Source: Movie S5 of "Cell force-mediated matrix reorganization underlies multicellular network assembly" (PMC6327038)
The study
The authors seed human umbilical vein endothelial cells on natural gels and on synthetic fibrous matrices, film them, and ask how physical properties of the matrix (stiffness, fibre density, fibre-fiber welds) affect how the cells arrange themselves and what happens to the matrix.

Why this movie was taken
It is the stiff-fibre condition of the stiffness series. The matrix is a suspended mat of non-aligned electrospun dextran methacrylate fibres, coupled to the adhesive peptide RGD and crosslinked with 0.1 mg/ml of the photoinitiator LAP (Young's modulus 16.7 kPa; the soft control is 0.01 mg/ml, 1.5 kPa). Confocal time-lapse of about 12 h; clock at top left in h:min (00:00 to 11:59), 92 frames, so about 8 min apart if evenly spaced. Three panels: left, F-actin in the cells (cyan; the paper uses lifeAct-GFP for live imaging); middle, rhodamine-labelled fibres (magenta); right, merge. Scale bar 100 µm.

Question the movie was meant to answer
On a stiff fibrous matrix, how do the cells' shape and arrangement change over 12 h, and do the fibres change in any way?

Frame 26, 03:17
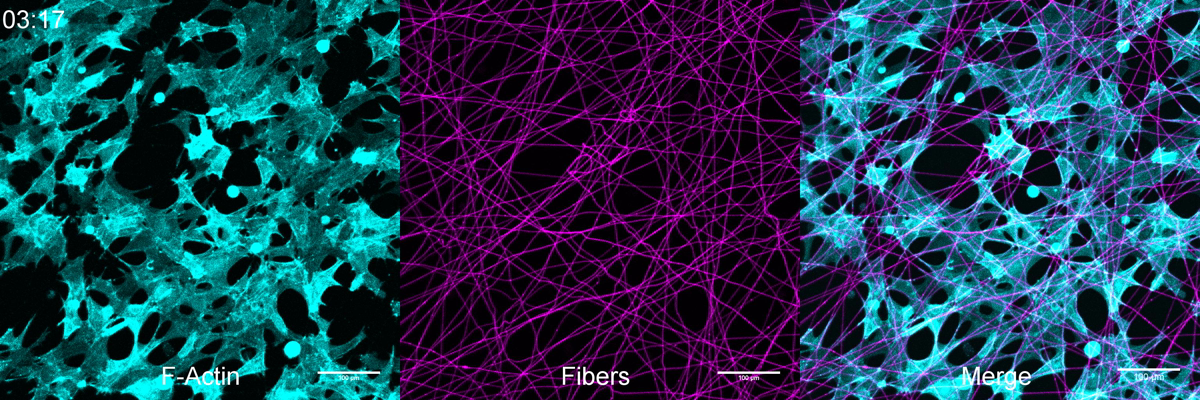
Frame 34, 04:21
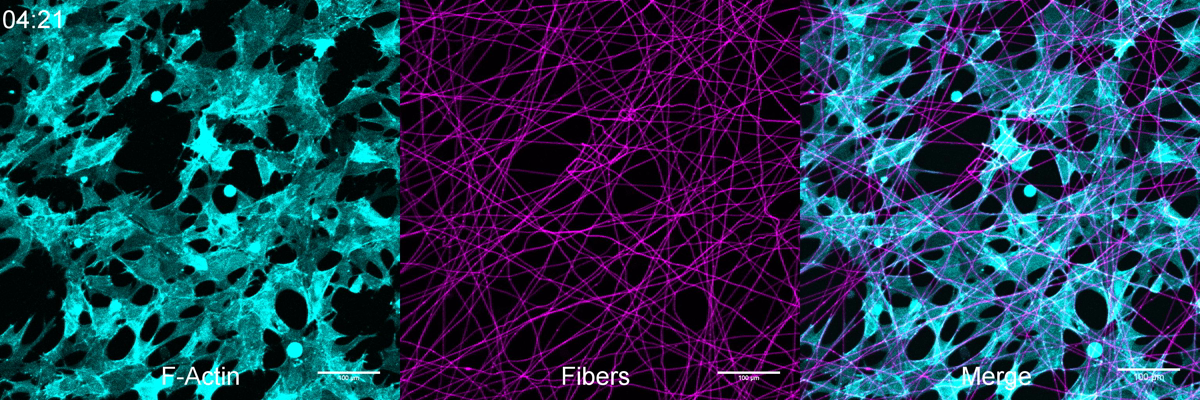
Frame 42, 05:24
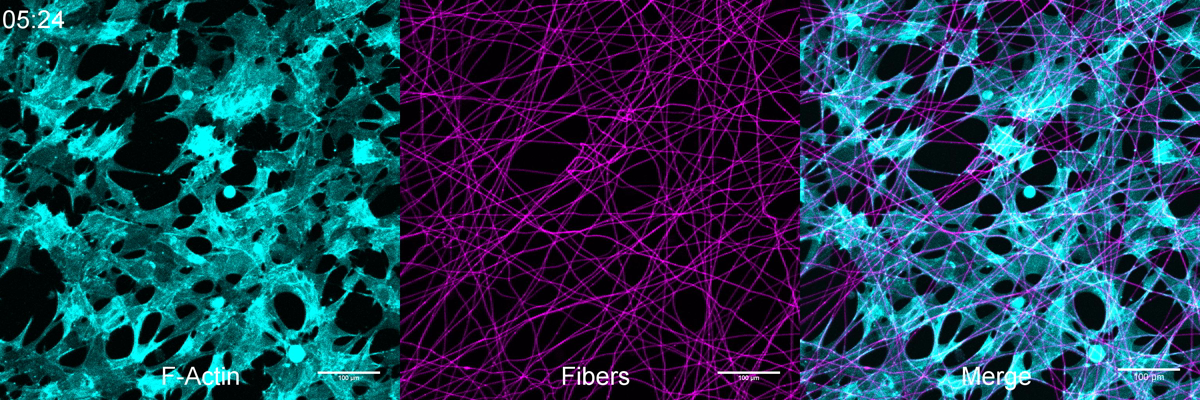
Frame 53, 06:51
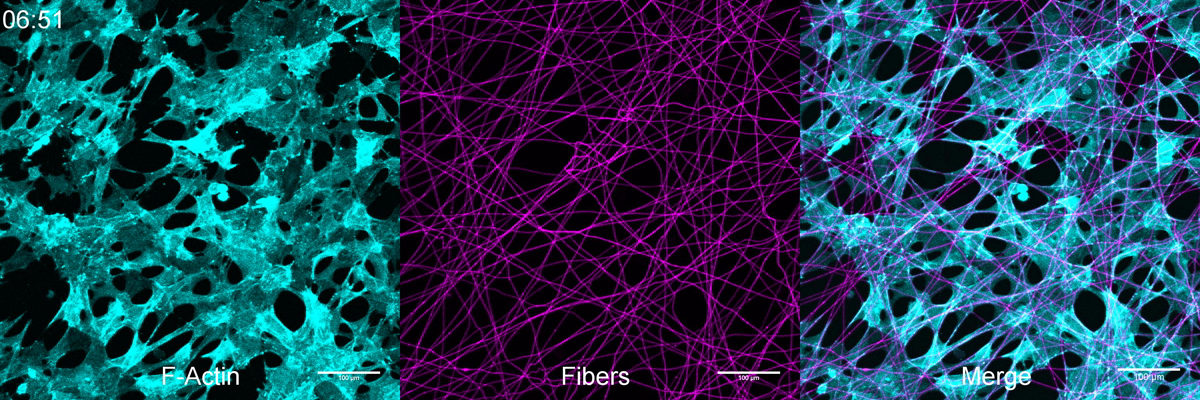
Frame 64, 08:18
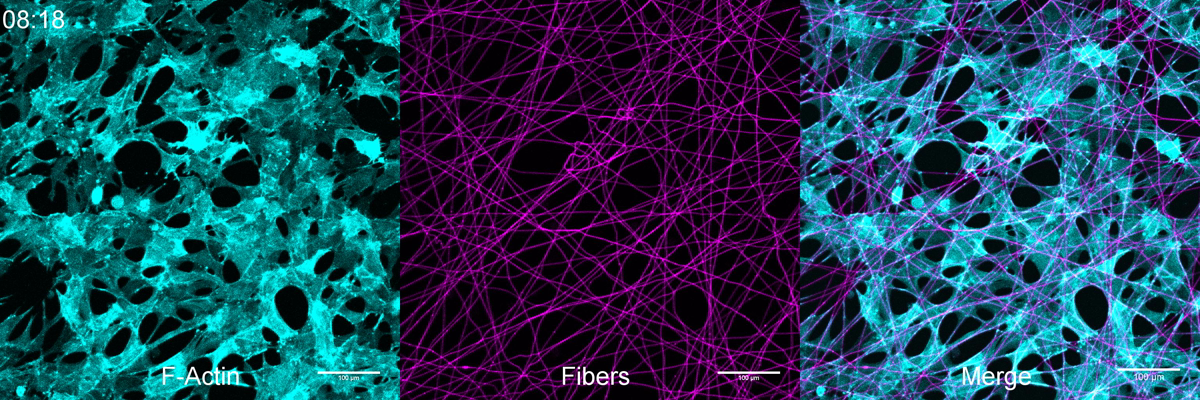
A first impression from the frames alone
Holes become pinned to fibre pores while the cells around them turn over. Frames: large holes settle over fibre pores and keep smooth actin-rich rims. At least one small oval hole in the dense region stays in almost the same place from about 03:41 to the end while surrounding cells change brightness and shape. The earlier measurement gave fibre cover inside large gaps falling from about 17% to 5%, against 34-37% under cells. Established: concave cell edges between fixed adhesions reflect a balance of line and surface tension. Inference: the mesh templates a stable perforation pattern, perhaps with a critical pore size above which cells cannot close the sheet.

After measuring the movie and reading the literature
Mesh openings bias where cell-sheet holes occur
In one movie, blood-vessel lining cells on a stiff fibre mat form a sheet whose holes sit over the wider openings between fibres, but most of these holes come and go rather than staying fixed.

First, what could not be tested: there is only one stiff movie, no perturbation of myosin or adhesion was available, and hole turnover was measured without locally registering the jittering fibres.

The stiff mat carries adhesive peptide only on its fibres, so the voids between them offer cells nothing to hold. The first reader saw holes in the endothelial sheet settle over those voids. That is correct. At the end fibres cover 7% of the area inside holes and 47% under cells, about 20 standard deviations beyond shifted fibre masks. Pore size sets the odds: of 352 pores, 6% of those 8-11 um wide are open, 59% at 19-26 um, and 7 of 7 above 35 um, while shifted masks give 12-18%. Pores measured at time zero predict the final holes moderately (AUC 0.77), and holes at 4 h more weakly (0.65).

"Pinned" is too strong. The two named large holes persist in the frames sampled, but only 15 of 89 holes followed from frame 29 reach the end, and in the dense region only 1 of 12 does so with less than 5 um net drift. Even among pores of 28 um or more, 18 of 28 were covered for at least three consecutive frames at some time. In 20-28 um pores the final state hardly depends on the earlier one (16/28 against 12/25); in the smallest pores it still does (9/36 against 9/133). The mesh biases where holes occur; it does not hold them. Some of the turnover may be jitter.

Two further parts fail. There is no actin-rich rim on average. There is no sharp critical size: the transition spans 12-34 um and its midpoint moves from 20 to 28 um with the fibre threshold. Edges overhang the void by about 3.6 um, which fits edge tension but does not prove it.

The soft mat (S3 and S4, one field) shows the same dependence on current pores. I withdraw the idea that softness erases the initial map: at about 4 h it predicts equally on both (0.64 and 0.65). The values part only later. One pore on the stiff mat, the oval, was widened from 42 to 50 um; widening across pores was small and mostly not significant.

The paper pictures perforated sheets (Fig. 4b, 4f) but describes a transition to monolayer, and its pore analysis (Fig. S7) concerns fibres. Size-limited closure over non-adhesive gaps is known in keratinocyte sheets, HUVEC spreading and scaffold pores. What remains new is a pore-by-pore measurement in this setting, from one movie.

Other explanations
(a) Chance overlap or optical artefact of location: 2%; shifted masks, low bleed-through, three actin thresholds (AUC 0.76-0.78 at frame 92) argue against it. (b) Frame jitter creates the turnover: about 25% as a major part. Fibre images shift by up to about 4 px and change locally between frames; turnover was measured with static pore positions, and a locally registered repeat was not run. Visible appearance and disappearance of small holes in the montage argues that turnover is not all jitter. (c) Sparse seeding: 10% as main cause; true early and at lower left, but fibre-crossed empty areas fill while pores stay open. (d) Cells make the pores by pulling fibres apart: 10% as main cause on stiff fibres. For: the oval widened 8 um; frame-1 pores that end open widened 1-2 um, closed ones did not. Against: late-pore comparison not significant (p = 0.05-0.64), and frame-1 pores already predict. (e) Local fibre density: 10%; weaker coefficient, correlated with size. (f) Purse-string with critical diameter: 10%; no rim, no sharp threshold.

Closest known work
Nearest opened: PMC4309897, keratinocyte sheets over non-adhesive discs: 100 um always closes, 150 um in about 20%, 200 um not; same principle, but epithelial, flat substrate, actin cable, larger scale. PMC7511357 (opened): HUVEC spreading across fibronectin gaps gets harder with gap width; same cell type, striped flat patterns, not a sheet. PMC3764044 (opened, 39): fibroblasts fill cryogel pores as tensioned chords, time to closure set by pore size. PMC5599538 (opened, 34): denser, stiffer meshes give tighter layers; no pore-by-pore data. PMC10209110 (opened, 35): very fine meshes; no pore-closure analysis in the passages read. Title and abstract opening only: PMC4510701 (36), PMC9875655 (28). What is left as new: the pore-by-pore open probability and turnover of holes in an endothelial sheet on a suspended random fibre mat, from one movie.

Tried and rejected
Actin-rich rim: no peak in the radial profile. Sharp critical size: broad and threshold-dependent. Persistence alone as proof of pinning: S2 matches it. 'Soft fibres erase the initial map' (held in my first version, now withdrawn): at matched time about 4 h the frame-1 pores score 0.64 on soft (S4 frame 75) and 0.65 on stiff (S5 frame 31), so there is no difference; only later values differ (soft 0.55 at 8 h and 0.54 at 24 h, stiff 0.77 at 12 h), without confidence intervals and with different cell cover. Memory loss as a general rule: fails in 8-14 um pores (9/36 vs 9/133). Lifetime chains can hop between neighbouring holes (one drifted 71 um), so long lifetimes may be overstated. Not run: local registration of fibres before measuring turnover; second stiff field; myosin inhibition.

